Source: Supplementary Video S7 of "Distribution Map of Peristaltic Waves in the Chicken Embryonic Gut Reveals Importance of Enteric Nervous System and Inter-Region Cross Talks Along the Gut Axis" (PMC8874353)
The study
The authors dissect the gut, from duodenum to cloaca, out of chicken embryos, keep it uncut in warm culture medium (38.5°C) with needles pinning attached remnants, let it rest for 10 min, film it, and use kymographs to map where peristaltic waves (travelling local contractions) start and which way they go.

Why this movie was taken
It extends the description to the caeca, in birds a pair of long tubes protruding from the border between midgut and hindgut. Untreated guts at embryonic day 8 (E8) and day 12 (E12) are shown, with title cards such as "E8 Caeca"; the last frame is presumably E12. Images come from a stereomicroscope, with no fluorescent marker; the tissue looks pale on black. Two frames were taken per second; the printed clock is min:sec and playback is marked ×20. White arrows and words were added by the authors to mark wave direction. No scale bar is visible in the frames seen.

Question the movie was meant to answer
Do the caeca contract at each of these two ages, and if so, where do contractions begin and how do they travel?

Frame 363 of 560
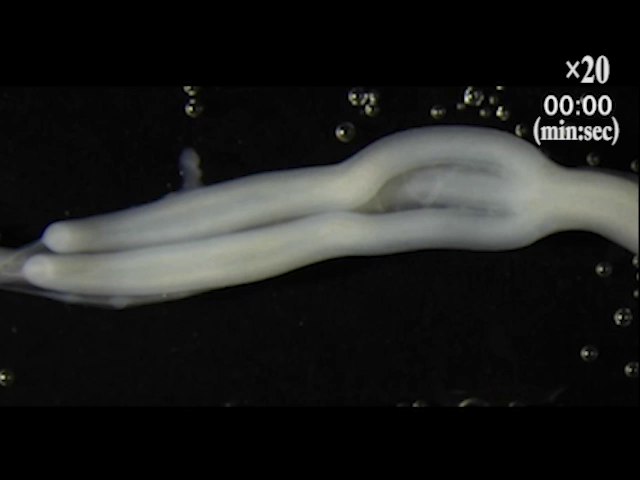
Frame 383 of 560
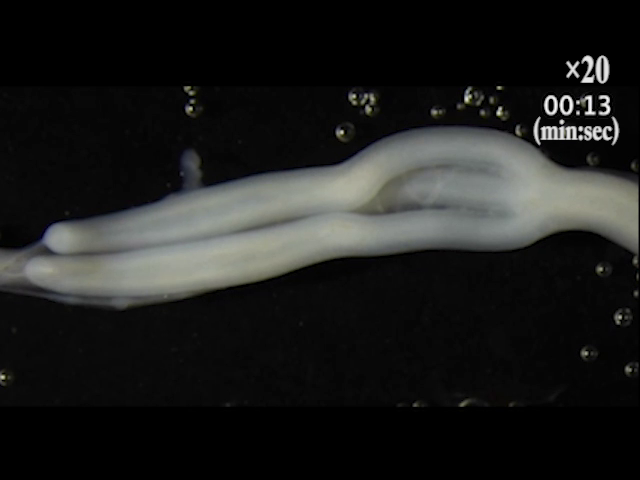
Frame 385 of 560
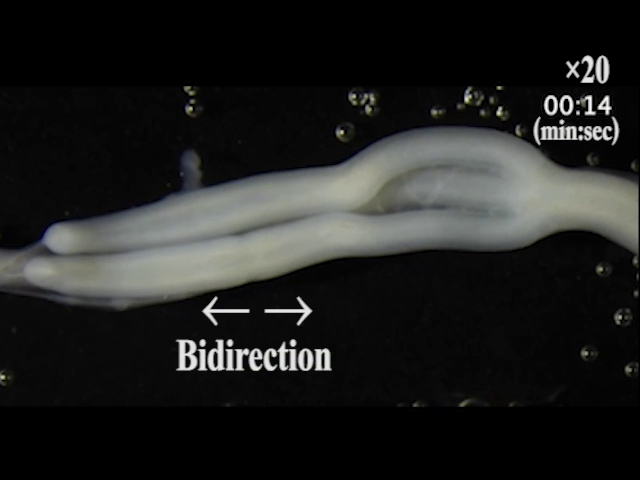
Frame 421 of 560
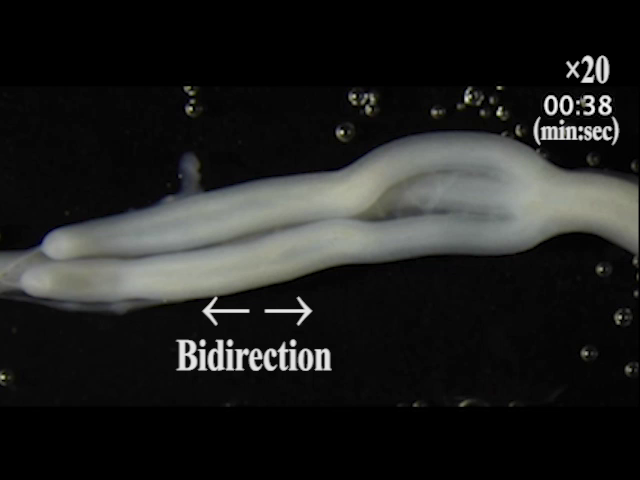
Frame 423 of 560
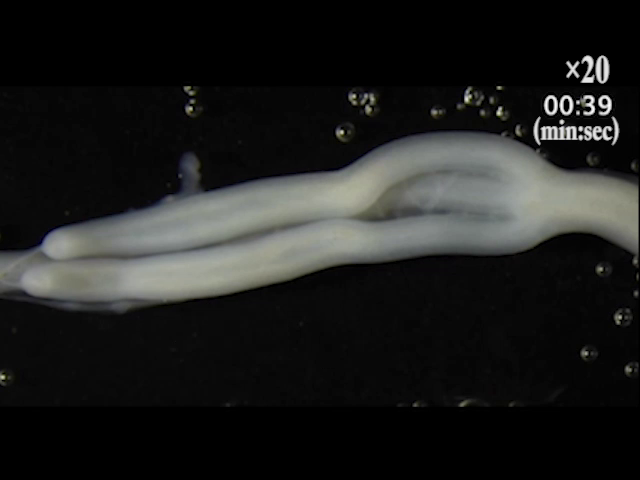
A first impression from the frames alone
A mid-wall site fires twice, and each contraction splits into two diverging rings. Seen: a paired notch appears at 00:14 (frame 385) in a wall that was smooth at 00:13, far from tip and base. By 00:18 it has become two rings moving apart. The same site fires again at about 00:22. The hindgut and the other caecum show no preceding contraction. Inference: the wall has a local pacemaker away from both ends, and its muscle conducts both ways. Firing twice from one place argues against a random mechanical trigger. A site released when end pacemakers pause would explain it, but so would local irritation from handling.

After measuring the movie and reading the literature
Mid-caecum contraction fires twice, spreading both ways
In one isolated chick embryo gut, a spot partway along a caecum squeezed twice about seven seconds apart, each squeeze splitting into two rings that moved in opposite directions; the two-way wave is what the authors' own label marks, but the text read does not describe the quick repeat.

First, what is untested: nothing here shows the cause. The movie has no calcium signal or drug, and holds one pair of contractions in one caecum of one embryo.

The chick caecum is a blind tube whose muscle squeezes in travelling rings. The first reader saw one place squeeze twice, each time giving two diverging rings. That is correct. The wall is smooth at frame 383, notched at 385 and split into two rings by 389; the same spot notches at 396-397 and splits again. On the free edge the notch rises from noise under 0.1 px to 4.0 px at frame 387, vanishes, and returns to 3.0 px at 398. The apexes coincide, 11 frames or about 7 s apart. The second distal ring follows the first by 11-13 frames all along its path. Spread is lopsided: distal rings nearly reach the tip, while both proximal rings stall 20-25 px away.

Nothing visible arrives beforehand. The second pulse does not run back from the stalled ring, so a visible echo is unlikely, though an electrical one remains possible. The simplest reading, about 75% likely, is a spontaneous local discharge in muscle that conducts both ways. 'Local pacemaker' claims too much: the site is silent until frame 470. Nor does firing twice exclude irritation.

Most of this is the authors' result. Their label 'Bidirection' sits on this event. Fig 8 counts two-way waves in E12 caeca and maps their origins, called random and sporadic; Fig 8A shows a similar split, apparently elsewhere. Caecal waves continue after separation from the main gut. The same group later reported that every E12 caecal region contracts on its own when isolated.

The remainder is the short interval. A commentary puts the refractory time of embryonic intestine at 10-60 s; isolated caecal pieces beat about every 50 s; the jejunal origin in Video 1 fires about every 67 s. Short intervals are not confined to the pair: later the far caecum carries three pulses roughly 8-11 s apart, which also stall. Yet the near caecum's wave at that time is single, and adult caecal muscle is already known to contract at comparable rates in some preparations. The measured speed, about 0.2 mm/s, is above the paper's range, so the time or length scale may be wrong; doubling the interval would bring it within the quoted refractory range. This is a small lead for a longer kymograph or calcium imaging, not a finding.

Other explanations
1. Mechanical irritation, about 10%. For: the source says peristalsis is very sensitive to touch, and tapping evokes contraction. Against: nothing touches or moves the gut in frames 377-384; 10 min rest. Firing twice does not exclude it, since one stimulus could start a short train.
2. Second pulse is an echo of the first proximal ring, about 15% for pulse 2 only. For: that ring lingers near x=270-275 until frame 395, one frame before refiring. Against: the second apex is at x=250, no line joins the two points, and the edge moves inward first near x=245-255. An unseen electrical echo is not excluded.
3. Release when end pacemakers pause: cannot tell. Known suppression makes it plausible, but only 14 s of film precede the event. Compatible with the main explanation.
4. Faint incoming wave, 5-10%. Against: none in the high-gain map. For: heavy compression could hide one, and slow tip darkening precedes onset.
5. Splice or repeated frames, below 2%: the clock runs on, and pulse 2 is weaker and follows pulse 1 with a steady lag.

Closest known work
Nearest: PMC8874353 (source, opened): same kind of mid-caecal two-way origin at E12; no close pair described.
PMC11903454 (opened, passages): same group, E9-E12 caeca; origins mostly at the ends, few in the middle at E12, latent rhythm everywhere, many waves vanish en route, isolated P2 interval about 50 s. No pair at 7 s found.
PMC9465477 (opened in full): model in which the first site is the likeliest to fire again; states a refractory time typically 10-60 s for embryonic intestine.
PMC5319669 (opened, passages): two-way nucleation in embryonic gut E5-E9; tetrodotoxin-insensitive.
PMC8226868 (opened, passages): adult hen caecal circular strips, 6.2 contractions per 2 min (about 19 s apart); cites broiler caecal segments at 14 per min in longitudinal muscle and a two-way avian peristaltic reflex. So short caecal intervals are not unknown in the adult.
What is left as new: only the short interval at an E12 embryonic site.

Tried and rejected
Against my reading: (a) no third firing at the site before frame 470; (b) near caecum's later wave is single, so pairing is not the rule; (c) jejunal origin in Video 1 fires about every 67 s, no pairs; (d) distal speed, about 0.2 mm/s or 11 mm/min with the Fig 8A scale bar, exceeds the medians near 5 mm/min and the whiskers of about 8-9 in Fig S6C, so clock or scale may be off; (e) slow tip darkening before onset.
My first draft called the later wave single without checking the far caecum; a check shows three pulses there.
Failed or limited: a check crashed; a check edge and gap maps upset by overlays; a check left of x=200 and curvature at x=210-240 after frame 397, and huge values at x=238 in a check, are edge-fit errors; a check map is crude because the gut is tilted; E8 kymographs in a check show bulk motion only; the a check far-caecum map was unregistered and was redone in a check.

